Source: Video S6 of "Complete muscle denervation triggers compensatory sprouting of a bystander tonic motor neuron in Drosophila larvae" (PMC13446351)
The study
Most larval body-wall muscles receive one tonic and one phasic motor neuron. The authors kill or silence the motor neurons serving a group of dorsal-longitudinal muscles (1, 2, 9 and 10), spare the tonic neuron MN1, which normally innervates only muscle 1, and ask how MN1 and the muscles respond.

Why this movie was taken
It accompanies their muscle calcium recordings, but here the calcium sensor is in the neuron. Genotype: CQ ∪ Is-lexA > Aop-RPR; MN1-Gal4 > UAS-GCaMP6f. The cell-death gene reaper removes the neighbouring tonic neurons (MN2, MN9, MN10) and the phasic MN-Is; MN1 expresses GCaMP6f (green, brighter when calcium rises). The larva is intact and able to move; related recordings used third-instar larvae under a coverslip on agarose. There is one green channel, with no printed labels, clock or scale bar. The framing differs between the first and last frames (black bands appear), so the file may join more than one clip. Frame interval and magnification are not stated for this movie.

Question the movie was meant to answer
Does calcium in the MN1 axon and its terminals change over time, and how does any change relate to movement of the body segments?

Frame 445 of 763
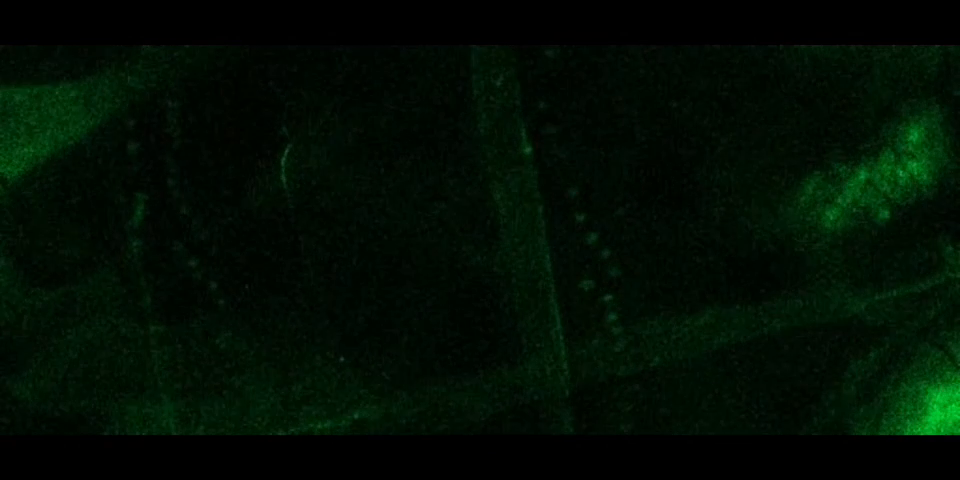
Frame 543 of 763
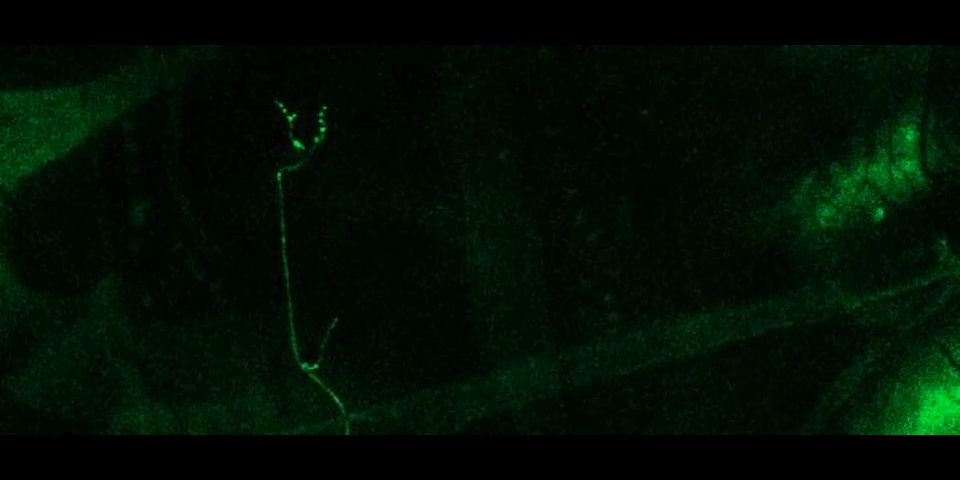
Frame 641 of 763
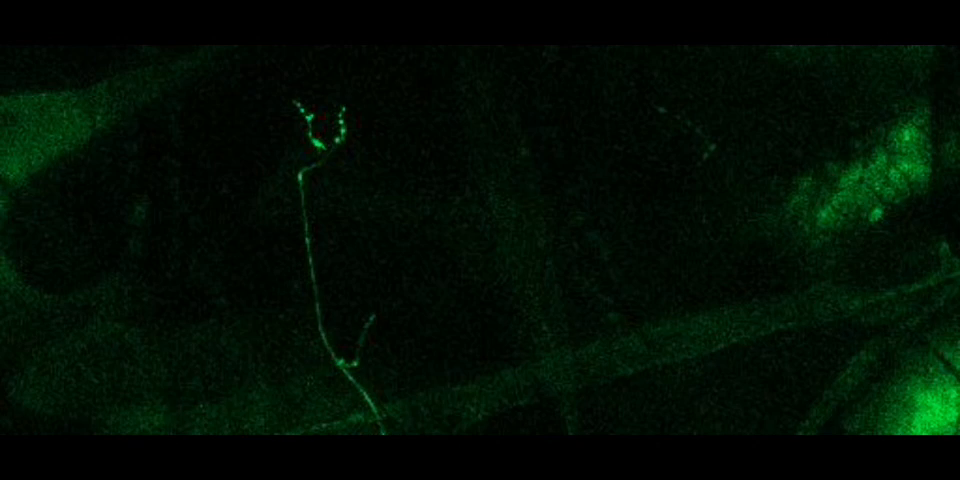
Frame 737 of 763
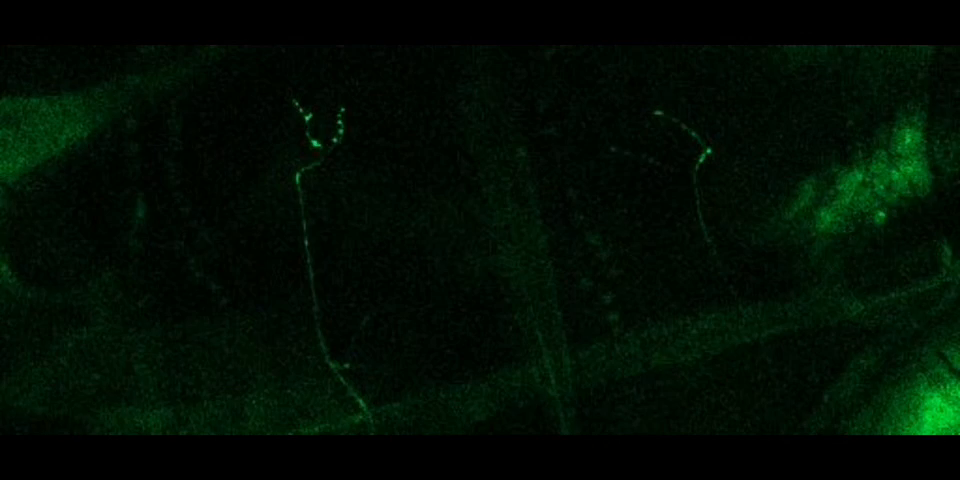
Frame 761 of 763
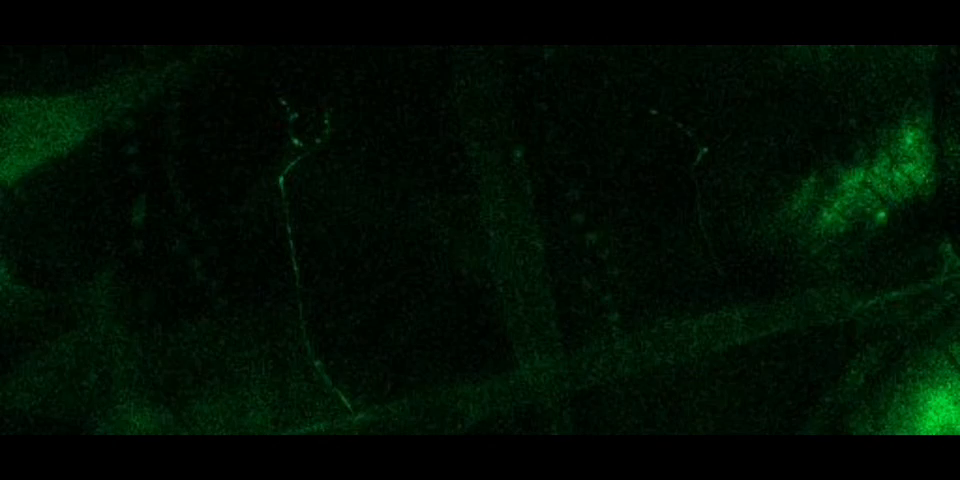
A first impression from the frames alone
Adjacent segments run different programmes: one long plateau beside three short bouts. Seen: the first MN1 stays bright from about 475 until its decline near 737, while its neighbour goes on and off three times. Known: overlap between segments occurs in restrained larvae, but a single passing wave would not make the neighbour fire repeatedly within one bout. Inference: segment-local drive, bracing, or altered central or sensory feedback after neuron loss.

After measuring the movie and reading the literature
One motor neuron stays on, its neighbour pulses
In one of one pairs of neighbouring body segments seen in a single fly-larva clip, one copy of a motor neuron kept its calcium high while the other rose and fell three times, for reasons this movie cannot identify.

What is missing comes first. There is no control or silenced larva with the sensor in MN1 and no unrestrained recording. Four other movies show muscle calcium for about one wave each and cannot test this point. The cause is therefore untested, and the claim covers one pair of neurons in one clip.

Each body segment of the larva has its own MN1, a motor neuron for a dorsal muscle. In ordinary crawling the copies fire in turn. In clip 2, in 1 of 1 visible neighbour pairs, they do not. The left MN1 stays bright from about frame 471 to 731. The right one rises faintly near 509, clearly near 599 and strongly near 701. The first pulse is weak and the last two are separated by a dim trough rather than silence.

The mismatch survives the artefact checks. There are 98 independent images. The right boutons remain sharp when dim. The left terminal is near a brightness ceiling, but its dimmer axon also stays up and does not follow the right neuron, at zero or other lags. Against this, the left branch weakly correlates with the right neuron (rho 0.29), sharpness of two background structures rises with it, and background blurs as the left neuron turns on.

Movement also cuts against my first account. The terminals shift together by 22-26 pixels. A direct test shows that their separation, though changing only about 2% overall, dips with the right neuron's pulses (rho -0.75); a second landmark agrees. With so few cycles this is not significant by circular shift (p 0.12-0.24). The right neuron may thus follow segment movement, as the paper states for Video S6. The left plateau is what that statement leaves out. Fig. 4 contains no neuronal trace, and Fig. 1, the graphical abstract and mmc2 do not address it.

My best guess, at about 50%, is that segment-local drive runs independently under restraint. The nearest precedent is isolated posterior nerve cord, whose hemisegments can run at different rates (PMC12088524); intact cord is more synchronous. Longer tonic bouts after synaptic weakening are known in restrained larvae (PMC12067288), but would not alone give pulses beside a plateau. Clip 1, same genotype, shows bouts of 102 and 116 file frames against 270, so the genotype does not always produce a plateau.

What remains new is one intact-animal example at identified terminals. It is real but anecdotal. Counting mismatched neighbours in control, silenced and ablated larvae under the same coverslip would decide the cause.

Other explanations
1. Shared rhythm or repeated weak waves, hidden in A by indicator or display ceiling, about 22%. For: ceiling, branch correlation 0.29, movement in step with B. Against: A's axon is below the ceiling and shows no match (rho -0.01; phase means 41, 53, 49, 47, 50 from pulse one to pulse three).
2. Ablation-related lengthening of MN1 activity (homeostasis or altered feedback), about 18%. For: synaptic weakening nearly doubles Ib bout duration and increases neighbour overlap in restrained larvae (PMC12067288). Against: intersegmental delay was unchanged there; longer bouts alone do not give pulses beside a plateau; same-genotype bouts in clip 1 last 102 and 116 file frames against 270, 2 of 3 fully seen bouts in left/clip-1 neurons being ordinary.
3. Focus or movement artefact making most of the pattern, about 10%. For: sharpness and position covary with B; blur at A's onset. Against: dim B boutons stay sharp, amplitude changes roughly tenfold.
Bracing or posture is compatible with the best guess or rival 2 and could not be measured.

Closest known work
Nearest: PMC12088524 (passages opened): hemisegments in isolated posterior nerve cord run at different frequencies simultaneously. Same: adjacent segments out of step. Left as new: seen in an intact larva, at identified MN1 terminals after neighbour ablation, as one plateau beside three pulses, n = 1 pair.
PMC12067288 (passages opened): restrained intact larvae, weakened synapses nearly double Ib bouts and increase overlap between adjacent segments; A1/thorax-restricted bouts acknowledged. Differs: no neuron loss; multi-segment analysis within waves.
PMC4637366 (passages opened): isolated-CNS waves, asymmetry, synchronous activity without a following wave.
PMC9018013 (passages opened): separable anterior and posterior rhythm generators, muscarinic drug, isolated CNS.
PMC7424871 (passages opened): Ib/Is ablation, synapse physiology and force; no in vivo segment timing in passages read.
PMC3247229 (passages opened): sensory inhibition slows crawling; no plateau/pulse pairing in passages read.

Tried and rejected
My first claim that no local shortening accompanies B's pulses is withdrawn: a direct test found a small shortening in step with B (rho -0.75), repeated with a second landmark, though not significant by circular shift.
Duplicate frames: collapsed, pattern stays. Focus: does not explain B's dimming, may alter amplitudes and A's onset. Ceiling: limits A's terminal, not its axon. Hidden common rhythm: no lagged match found, low power. Muscle movies as controls: unsuitable. Automatic drift tracking on the row hardly moved and was not used. Seconds not given: frame interval unknown.

